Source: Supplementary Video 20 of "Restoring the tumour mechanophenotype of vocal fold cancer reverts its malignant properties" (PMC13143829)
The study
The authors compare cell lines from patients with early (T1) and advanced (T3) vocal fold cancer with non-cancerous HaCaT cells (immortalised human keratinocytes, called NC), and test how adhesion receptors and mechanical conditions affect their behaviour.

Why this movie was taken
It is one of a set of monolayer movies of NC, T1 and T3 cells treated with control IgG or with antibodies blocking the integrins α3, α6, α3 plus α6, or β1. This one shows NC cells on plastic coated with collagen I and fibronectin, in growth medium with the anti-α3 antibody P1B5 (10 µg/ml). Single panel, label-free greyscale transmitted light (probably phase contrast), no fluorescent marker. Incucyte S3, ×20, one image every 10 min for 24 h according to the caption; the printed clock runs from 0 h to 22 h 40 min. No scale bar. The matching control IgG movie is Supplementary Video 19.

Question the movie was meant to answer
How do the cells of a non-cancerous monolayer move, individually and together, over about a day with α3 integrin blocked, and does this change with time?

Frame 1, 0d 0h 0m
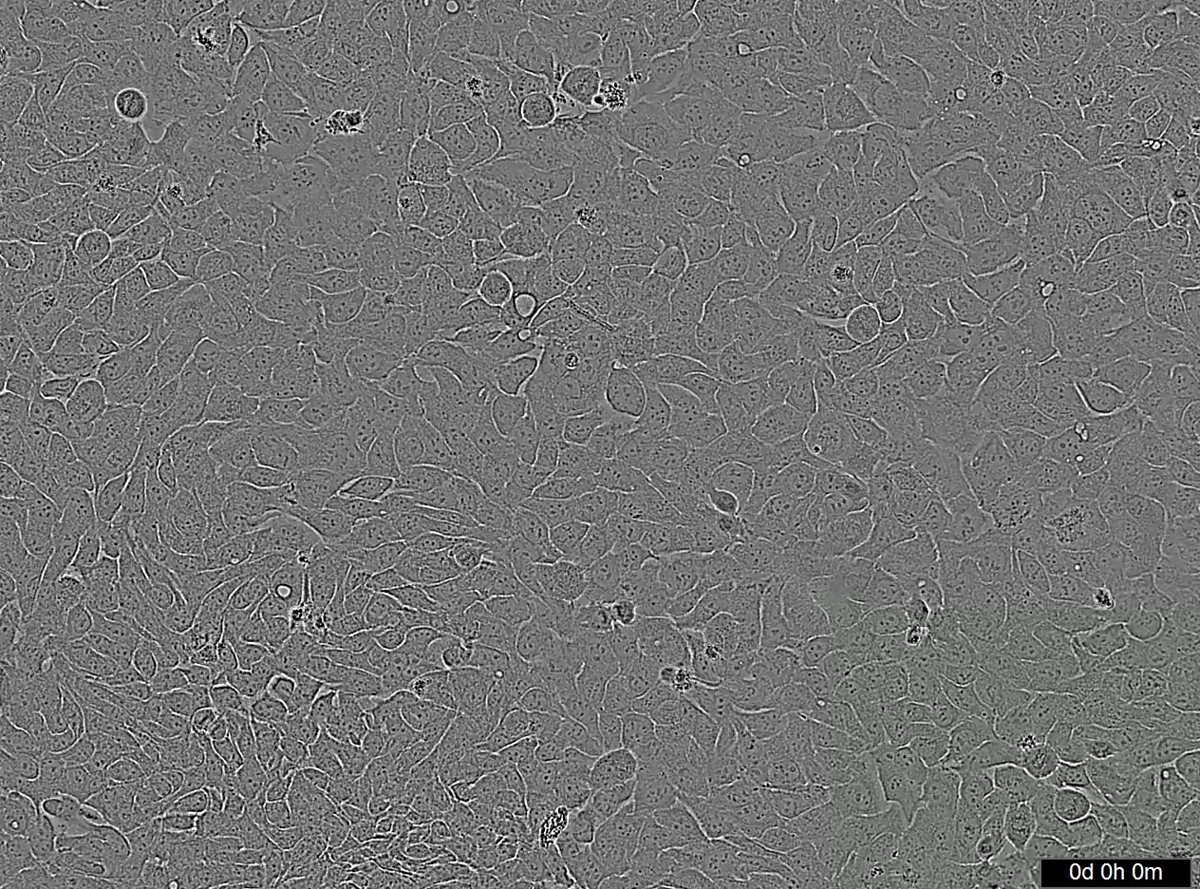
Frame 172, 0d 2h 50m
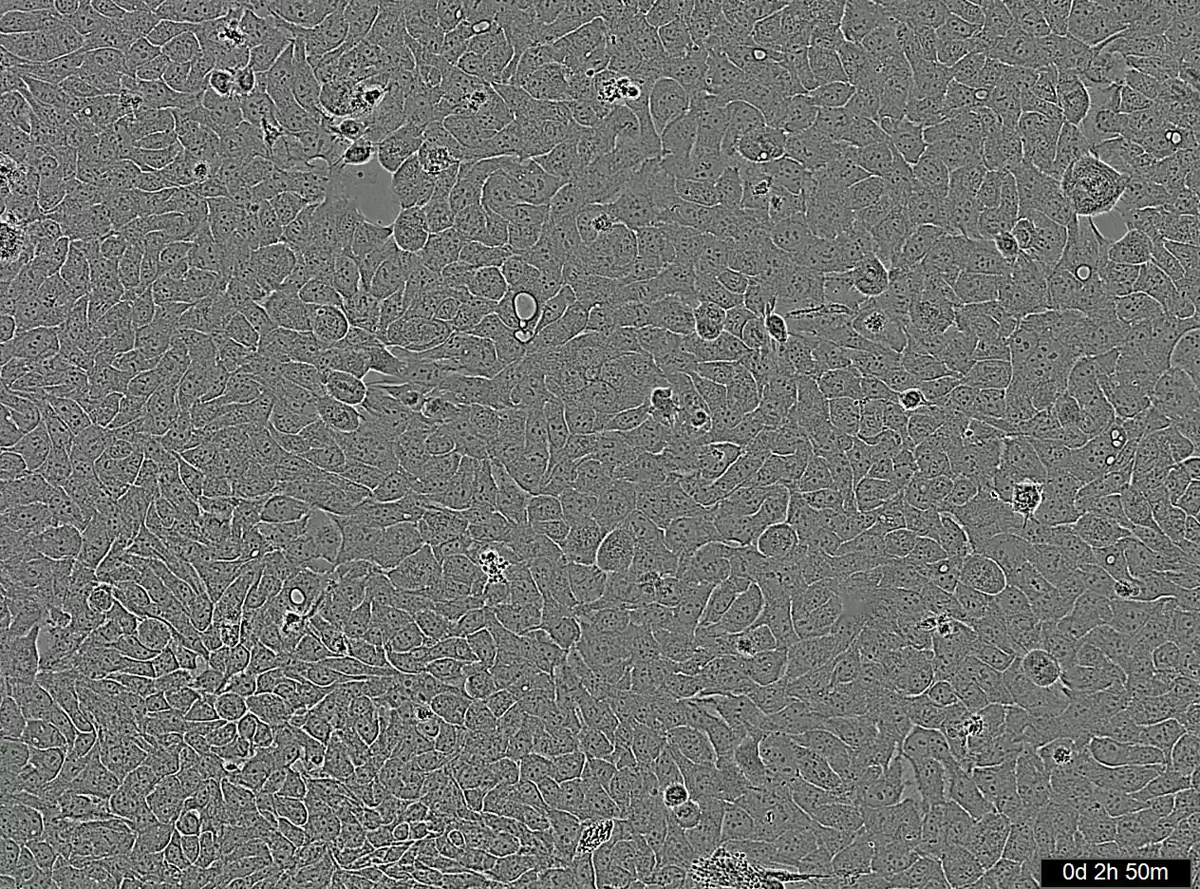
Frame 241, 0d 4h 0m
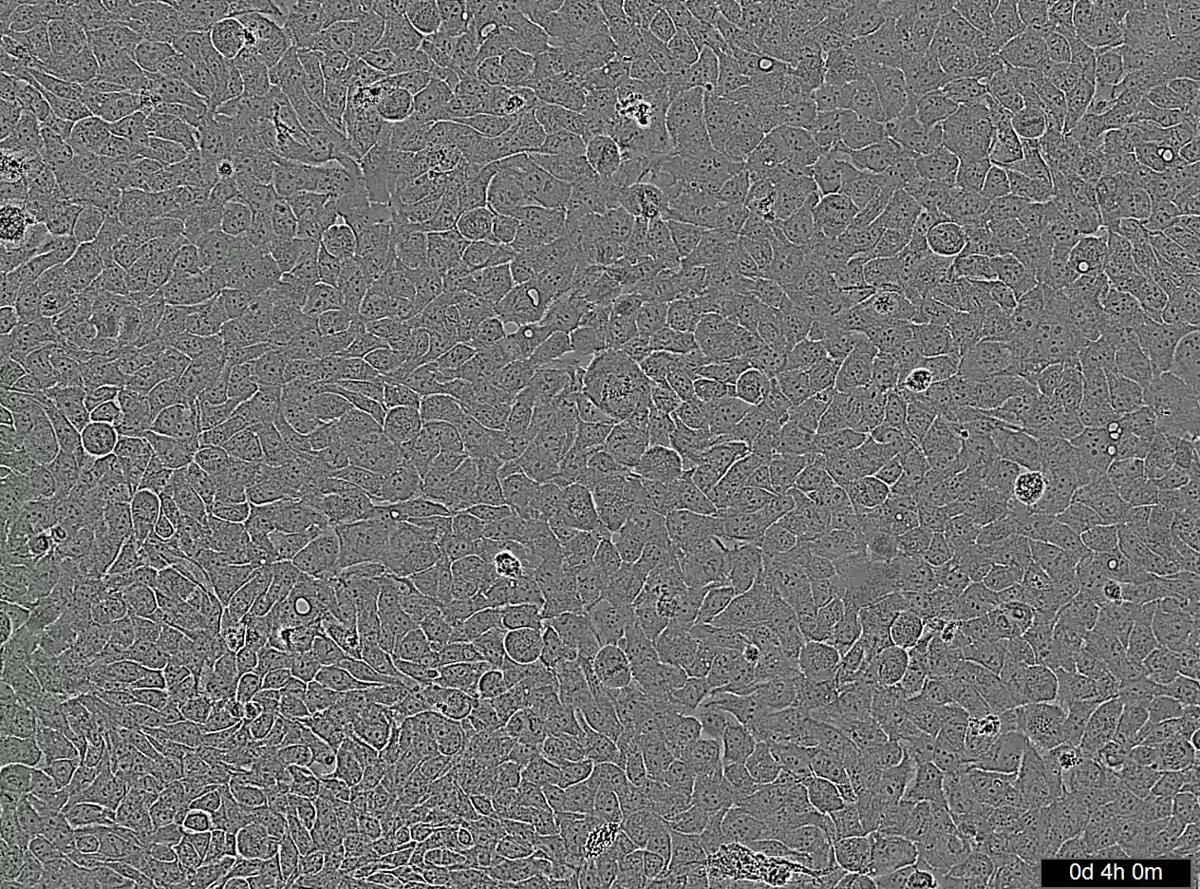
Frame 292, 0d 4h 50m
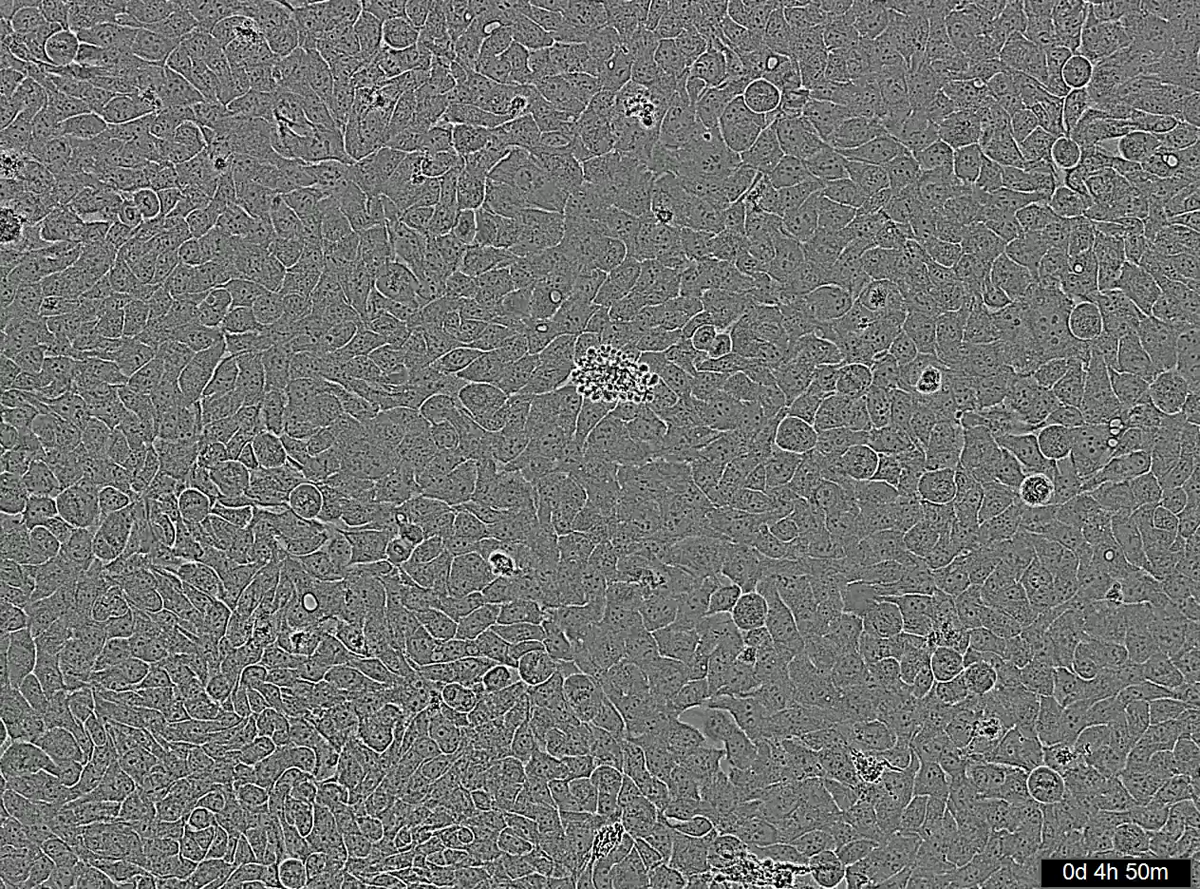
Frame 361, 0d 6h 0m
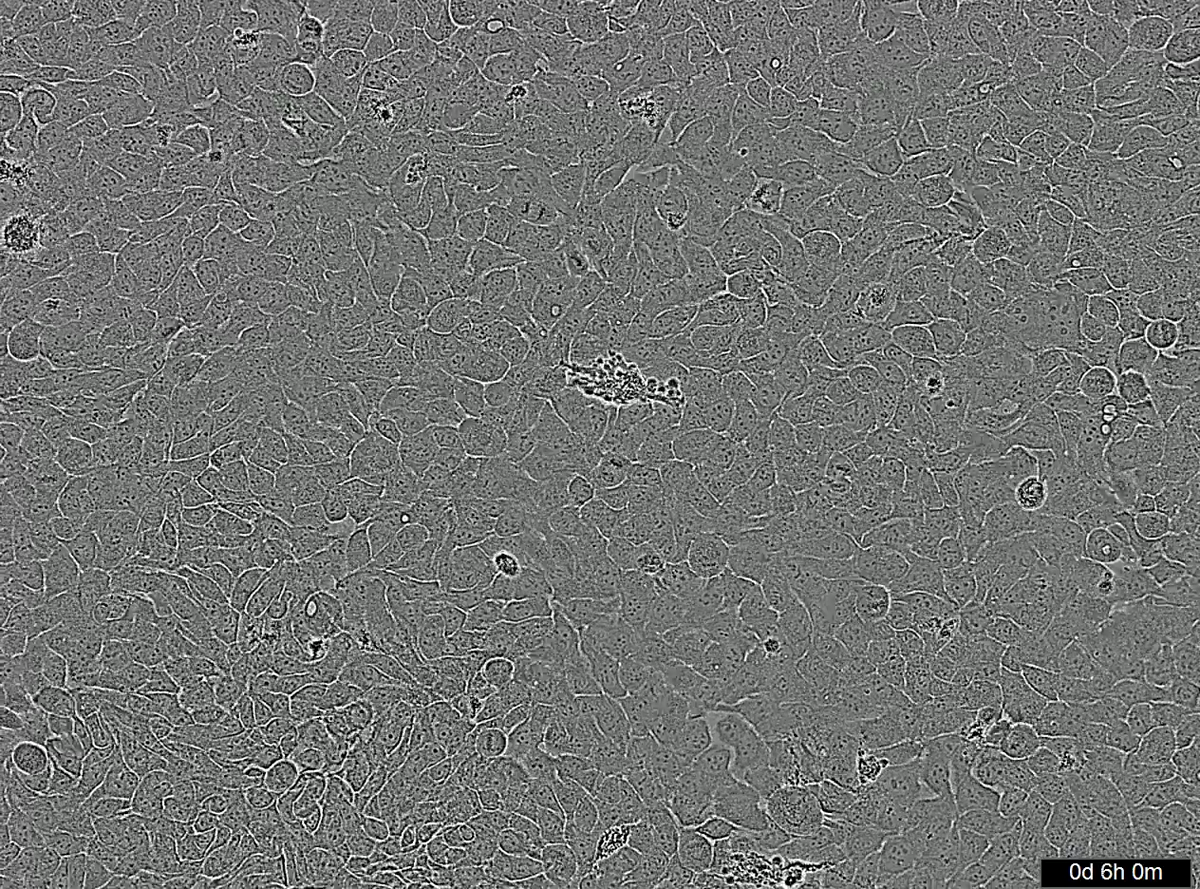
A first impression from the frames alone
The α3-blocked sheet lacks the large coherent early flow of the IgG sheet yet slows to a similar final speed. In this movie the regions share a drift of about one cell width over the day, mostly in the first few hours. After that they rearrange locally, and local speed falls by about 40%. My earlier comparison found that the IgG sheet moves together by several cell widths before about 10 h and then slows to nearly the same speed. Established knowledge: α3β1 binds the laminin-332 that keratinocytes lay down and affects migration speed and persistence in other keratinocyte studies. Inference: α3 may be needed to align traction between neighbours, while the late slowing is a separate density or junction effect. Each condition has one field, so density, position in the well or a medium change could also explain the difference.

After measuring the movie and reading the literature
Blocking integrin α3 and the missing early flow
In one filmed field per treatment, control skin-type cells drifted together by about eight to ten cell widths over a day while cells with integrin α3 blocked drifted about one, but the source paper already plots this and a single field each cannot show that the antibody is the cause.

The test that would settle this, replicate wells matched for density and position, cannot be run: there is one α3-blocked and one IgG field of NC cells. The report therefore describes two fields and leaves cause open.

Confluent HaCaT sheets can move as one body without a wound edge. The IgG field does so: over 10 h, 176 of 176 PIV windows moved more than 50 µm, with a mean of 205 µm. In the α3-blocked field 5 of 176 did, with a mean of 27 µm. Three quality cut-offs give the same contrast. The α3 sheet is not without coherence; 175 of 176 windows share its small drift direction. Local, drift-corrected speed then falls 43% in α3 and 56% in IgG. IgG ends about 20-27% faster, so 'similar final speed' is fair but not exact. Plate movement is excluded as the cause: the fields share only one jump, at about 12 h.

The proposed mechanism, α3 aligning traction between neighbours, is untested, and the measurements pull in different directions. The α3 field is slower locally from the first hours, with a shorter correlation length. This suggests a wider loss of motility, and the α3α6 and presumed β1 fields look alike (9 and 11 of 176 windows). However, the α6 field is locally as fast and as correlated as IgG yet flows only partly (87 of 176), so local motility alone does not set the flow. In T1 cells all 176 windows flow with α3 blocked. Well position is a serious rival, since HaCaT sheets in 96-well plates stream from edge to centre hours after serum is returned. Density was compared only by eye.

The finding is in the source paper. Its text says that blocking α3, α6 and β1 reduces NC collective motion and accelerates jamming, citing this video, and Fig. 3d plots the IgG peak and the low α3 curve. Independently, α3 knockdown slows MDCK collectives and impairs directionality. Nothing in the main observation is new.

One side result was tested. The bumps in Fig. 3d near 12-14 h, and near 20-21 h for β1, appear in my chunked speeds and vanish when the few jump steps are dropped: 12.4 to 8.4 µm/h in α3, 19.1 to 6.4 at 20 h in the presumed β1 field. They are probably plate shifts left in total velocity, and do not change the early contrast. The Reporting Summary could not be read as text, so replicate numbers remain unchecked.

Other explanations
1. Well position or medium-change response, about 40%. HaCaT sheets in 96-well plates flow from edges to centre, moving 5-8 h after serum restimulation. For: one field per well; IgG flow is an early transient; the α6 field is as locally motile as IgG but flows little and in another direction. Against: 3 of 4 blocked fields lack flow and are also locally slower. Those cells were serum-starved; no starvation is stated here. Position cannot be tested.
2. Starting density, about 10%. By eye the sheets look alike; the texture proxy failed.
3. Plate or stage drift: excluded for the main effect (<2%). The jump shared by the seven fields is about (5.5, 4.8) µm at 11.8-12.0 h; other rapid motion correlates weakly between fields (|r| up to 0.15).
4. Separate late slowing (first reader). All 5 NC fields slow, so it does not require a large early flow; this does not establish a second mechanism.

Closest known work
PMC13143829 (source, opened): same movies and PIV result. Nothing in the main observation is left as new.
PMC8784505 (opened, nearest independent paper): α3 knockdown slows collective MDCK migration on collagen I and laminin and impairs directionality. Differs: canine kidney cells, RNAi, free-edge expansion.
PMC6131553 (opened): edge-free, millimetre-scale HaCaT flow, abolished by EGFR inhibitors; serum-triggered, no α3 block in passages read.
PMC9371707 (opened): HaCaT flow from edge to centre in 96-well plates, abolished by FAK inhibitors; no α3 test in passages read.
PMC3341393 (opened): P1B5 blocks keratinocyte attachment to purified laminin-332 and partly blocks spreading on deposited laminin-332; no collective flow.
PMC13286361 (opened): zebrafish α3/α6b integrins act partly redundantly; combined mutants migrate more slowly. A migrating primordium, not a confluent sheet.

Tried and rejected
Stage drift as the cause of the IgG flow: rejected by comparing fields at the same clock times. PIV quality threshold as the cause: rejected at three cut-offs. Density by dark-dot and ridge texture: uninformative, since the dot count falls while the sheet gets denser. Lower-left debris in IgG as a plate marker: rejected because it moves. My earlier wording that a general loss of motility explains the missing flow is narrowed: the α6 field speaks against it. First PIV script returned no result. Viewing other16 was refused; its frames were already in /data. One duplicated image in α3α6 was removed.

